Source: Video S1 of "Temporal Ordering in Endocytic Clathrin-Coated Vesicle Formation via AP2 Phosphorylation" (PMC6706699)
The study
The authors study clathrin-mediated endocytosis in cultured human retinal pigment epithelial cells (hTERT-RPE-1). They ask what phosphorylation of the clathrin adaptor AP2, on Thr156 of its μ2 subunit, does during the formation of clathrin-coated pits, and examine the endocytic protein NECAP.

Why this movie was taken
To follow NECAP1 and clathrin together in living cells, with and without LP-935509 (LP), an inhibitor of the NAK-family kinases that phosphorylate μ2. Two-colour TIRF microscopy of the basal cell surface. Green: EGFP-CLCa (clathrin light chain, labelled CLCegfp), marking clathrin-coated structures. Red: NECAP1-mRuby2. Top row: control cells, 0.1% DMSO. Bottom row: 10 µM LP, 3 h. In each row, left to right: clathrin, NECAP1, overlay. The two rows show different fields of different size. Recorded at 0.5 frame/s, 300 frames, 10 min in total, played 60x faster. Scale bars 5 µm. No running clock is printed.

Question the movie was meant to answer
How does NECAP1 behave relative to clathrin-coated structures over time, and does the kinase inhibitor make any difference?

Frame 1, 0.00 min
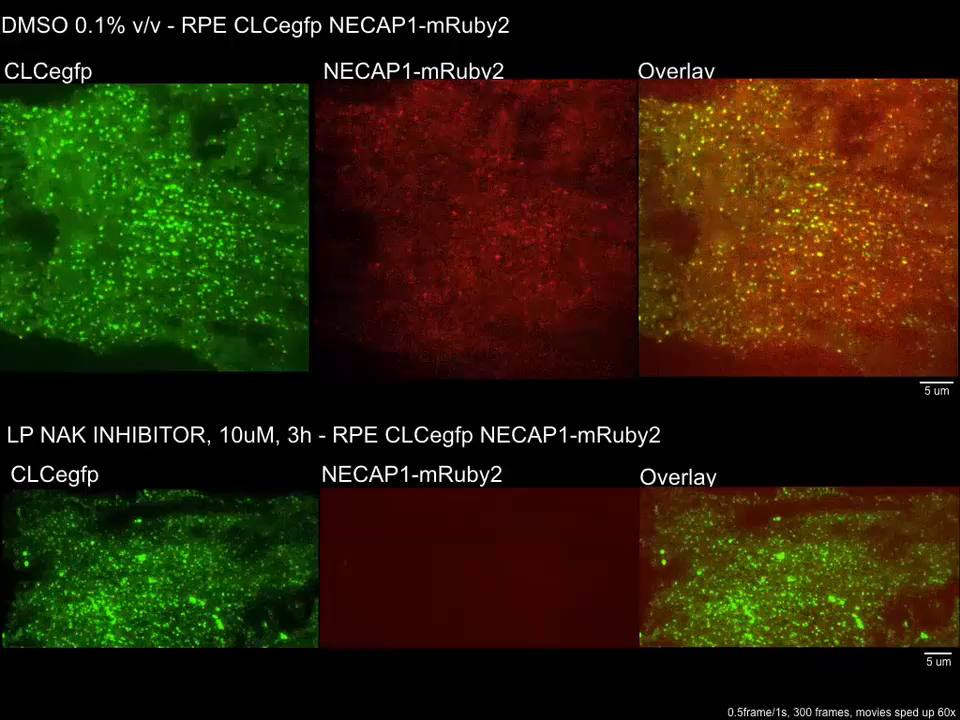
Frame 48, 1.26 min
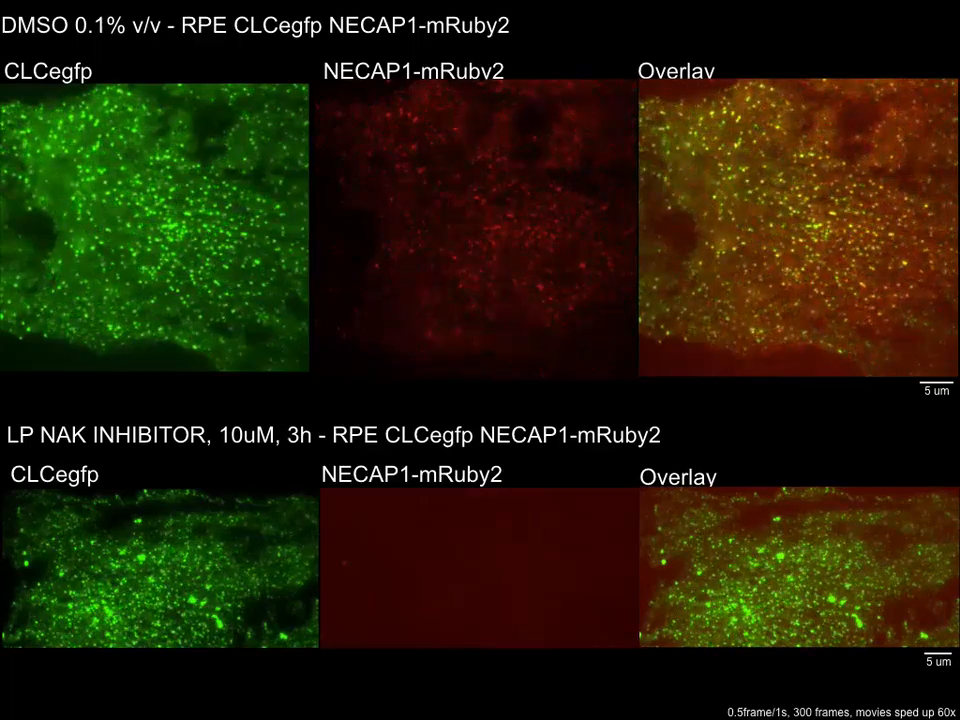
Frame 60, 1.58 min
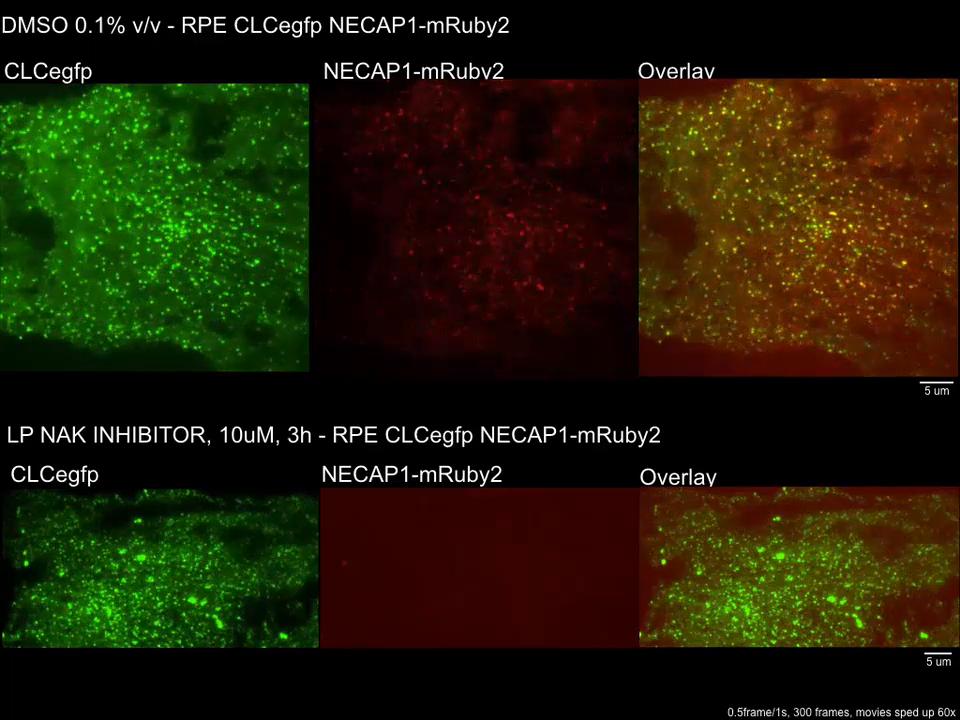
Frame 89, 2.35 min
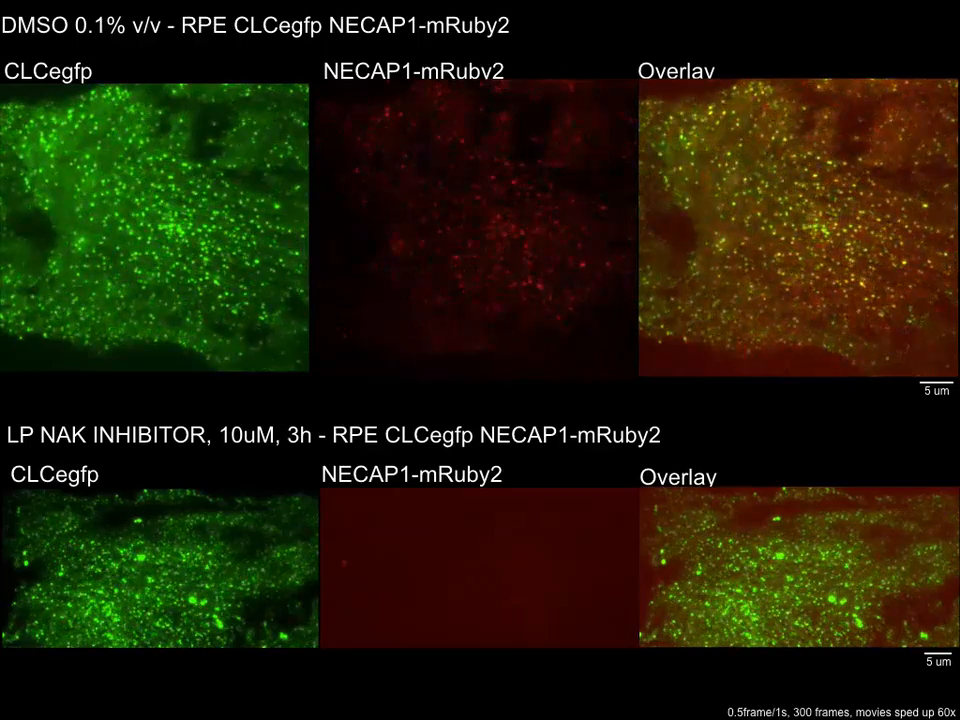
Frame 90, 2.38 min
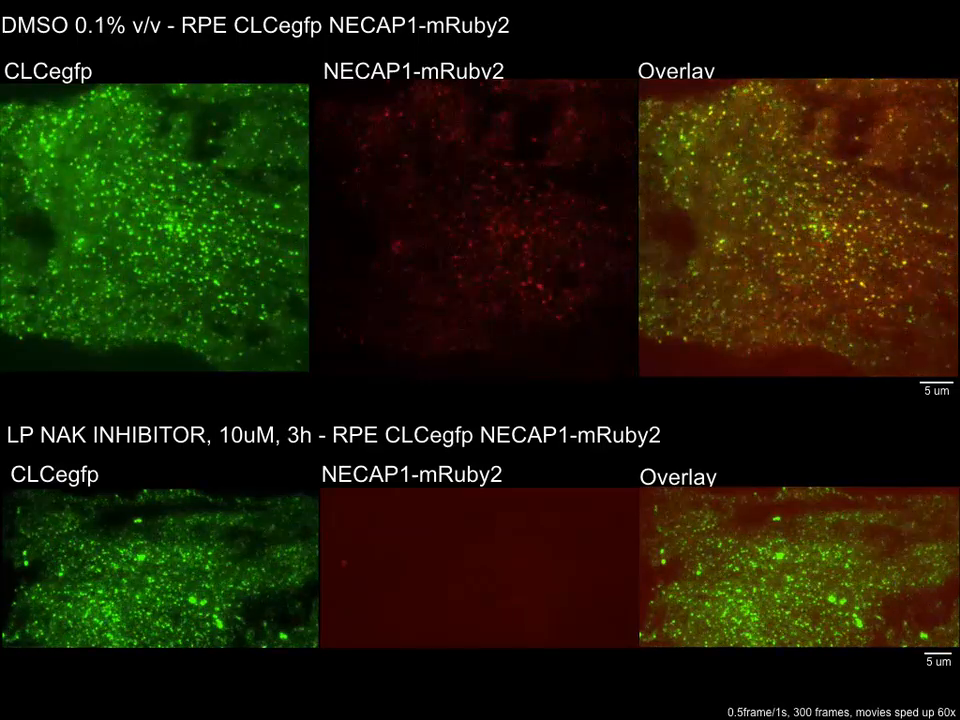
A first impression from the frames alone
The LP-treated cell also lacks the diffuse NECAP1 pool. Frames: the LP NECAP1 channel is almost flat, shows no clear cell outline and does not fade, whereas the control cell has a strong haze that bleaches. Inference: blocking recruitment to coats alone should leave NECAP1 in the cytosol and might even raise the haze. Either this cell expresses little NECAP1-mRuby2, or LP lowers NECAP1 stability, or NECAP1 moves out of the TIRF field, or display scaling hides it. NECAP1 instability when it cannot bind phosphorylated AP2 would be unexpected and is not addressed by the background.

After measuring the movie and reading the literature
One dim, compressed panel; NECAP1 loss unproven
In the single drug-treated cell shown, the red NECAP1 panel is almost uniform and does not fade, but red display offsets differ between panels of this movie and compression erases weak signal, so it cannot show that the drug removes NECAP1 from the cell.

First, what could not be done: there is one LP cell and one control cell, no raw data, no stated display range, and no NECAP blot of LP lysate. The cause of the flat panel is therefore untested.

NECAP1 binds phosphorylated AP2, so kinase block should release it from coated pits into the cytosol. The first reader noticed that the LP cell seems to lack even the cytosolic haze and asked whether the protein itself is lost.

The visible difference is real in this one pair of cells. Control haze bleaches, contrast falling from 42 to 12 levels; LP contrast stays near 3. The file loops at frame 225, so the control's recovery is a restart.

The panel is a poor witness. The same control data appear with backgrounds near 4.5 in one panel and 56 in another at the end of the pass, so grey levels are not comparable between panels. The LP panel is reduced to uniform codec blocks. Real control signal at one tenth gain, re-encoded there, becomes equally flat; at full gain the same test recovers it. In the one other movie, SNX9 in NECAP-depleted cells gives the same flat wash without LP.

Two measurements go against display scaling as the only cause. Even at 2% gain a control-like haze fades by about 2 levels, whereas the LP cell fades 1.4 and its background 1.5. In the overlay, control cell red falls 126.5 to 72.7 while LP stays at 73-74. So either the gain is extremely low or this cell had very little bleachable NECAP1-mRuby2. A small red excess at clathrin spots remains, 3.6% of control and above its null; green bleed-through may explain it.

The movie also disagrees with the paper's pooled data: 31% of LP pits are NECAP1-positive with clearly measurable traces, yet almost none is visible here. So this field is not a fair picture of LP cells. The legend's 50% decline cites pit measurements, and the co-immunoprecipitation shows binding without a NECAP input lane. Instability is disfavoured, indirectly, by worm mutants that are not recruited yet are stable (PMC5785209) and by well-expressed R90A NECAP1 in RPE cells.

Conclusion: lost recruitment is published. Loss of the diffuse pool is seen in 1 of 1 compressed panels and not established. A technical or single-cell cause is most likely (about 85%, inference); LP-driven loss of NECAP1 about 5%. Raw 561-nm frames of several LP cells and a lysate blot would settle it.

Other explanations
(a) This cell has little NECAP1-mRuby2, or it was already bleached: about 30%. For: no bleaching in single panel or overlay; a low-expression population was chosen (Fig S4G). Against: nothing direct. Untested. (b) LP lowers total NECAP1: about 5%. For: same non-bleaching result; legend says overall levels declined by about 50%, though citing pit measurements. Against: worm NCAP-1 mutants that are not recruited are stable on western blot, 2 biological replicates (PMC5785209); RPE NECAP1-R90A, with weakened P-AP2 binding, is strongly expressed (Fig S6G). These are mutants, not LP, so indirect. (c) NECAP1 outside the TIRF depth: about 5%. Clathrin is in focus in the same field, against gross defocus; the 561-nm depth is untested. (d) The rest, about 5%: other causes. The weak, non-fading, clathrin-aligned LP red could be GFP bleed-through, since LP green does not fade either (68.0 to about 65); inferred, not tested.

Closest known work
Nearest: PMC6706699 (source, opened): same cells, drug and probe; reports lost recruitment and about 50% lower NECAP1 level at pits. PMC5785209 (opened): worm NCAP-1 enrichment depends on AP2 phosphorylation and non-recruited mutants remain stable by blot; differs in organism and uses mutants. PMC6739873 (opened by keyword): mu T156A does not fully abolish NECAP recruitment in worms. PMC3794858 (opened by keyword): NECAP1 function; no passage on a diffuse pool or stability. What is left as new: only an unanswered question, whether LP changes total or diffuse NECAP1; the movie gives no sound positive evidence for it.

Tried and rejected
Raw smoothed LP red-clathrin correlation (0.41) rejected as evidence of cell shape: shifted or flipped masks reach 0.68. Detrended version (0.353) only equals the best shift. Pit-aligned LP red (0.100) exceeds its null but was not called NECAP1: GFP bleed-through is not excluded, and in simulation the measure is not proportional to gain (0.069, 0.014, 0.043, 0.053 at gains 0.1, 0.05, 0.03, 0.02). Simulated contrast at gains of 0.05 and below is also erratic, so only fade is used there. First version's 70% for scaling was lowered after the overlay and low-gain fade tests went against scaling alone. JPEG simulation is a cruder version of a check. Failed scripts rerun as a check.

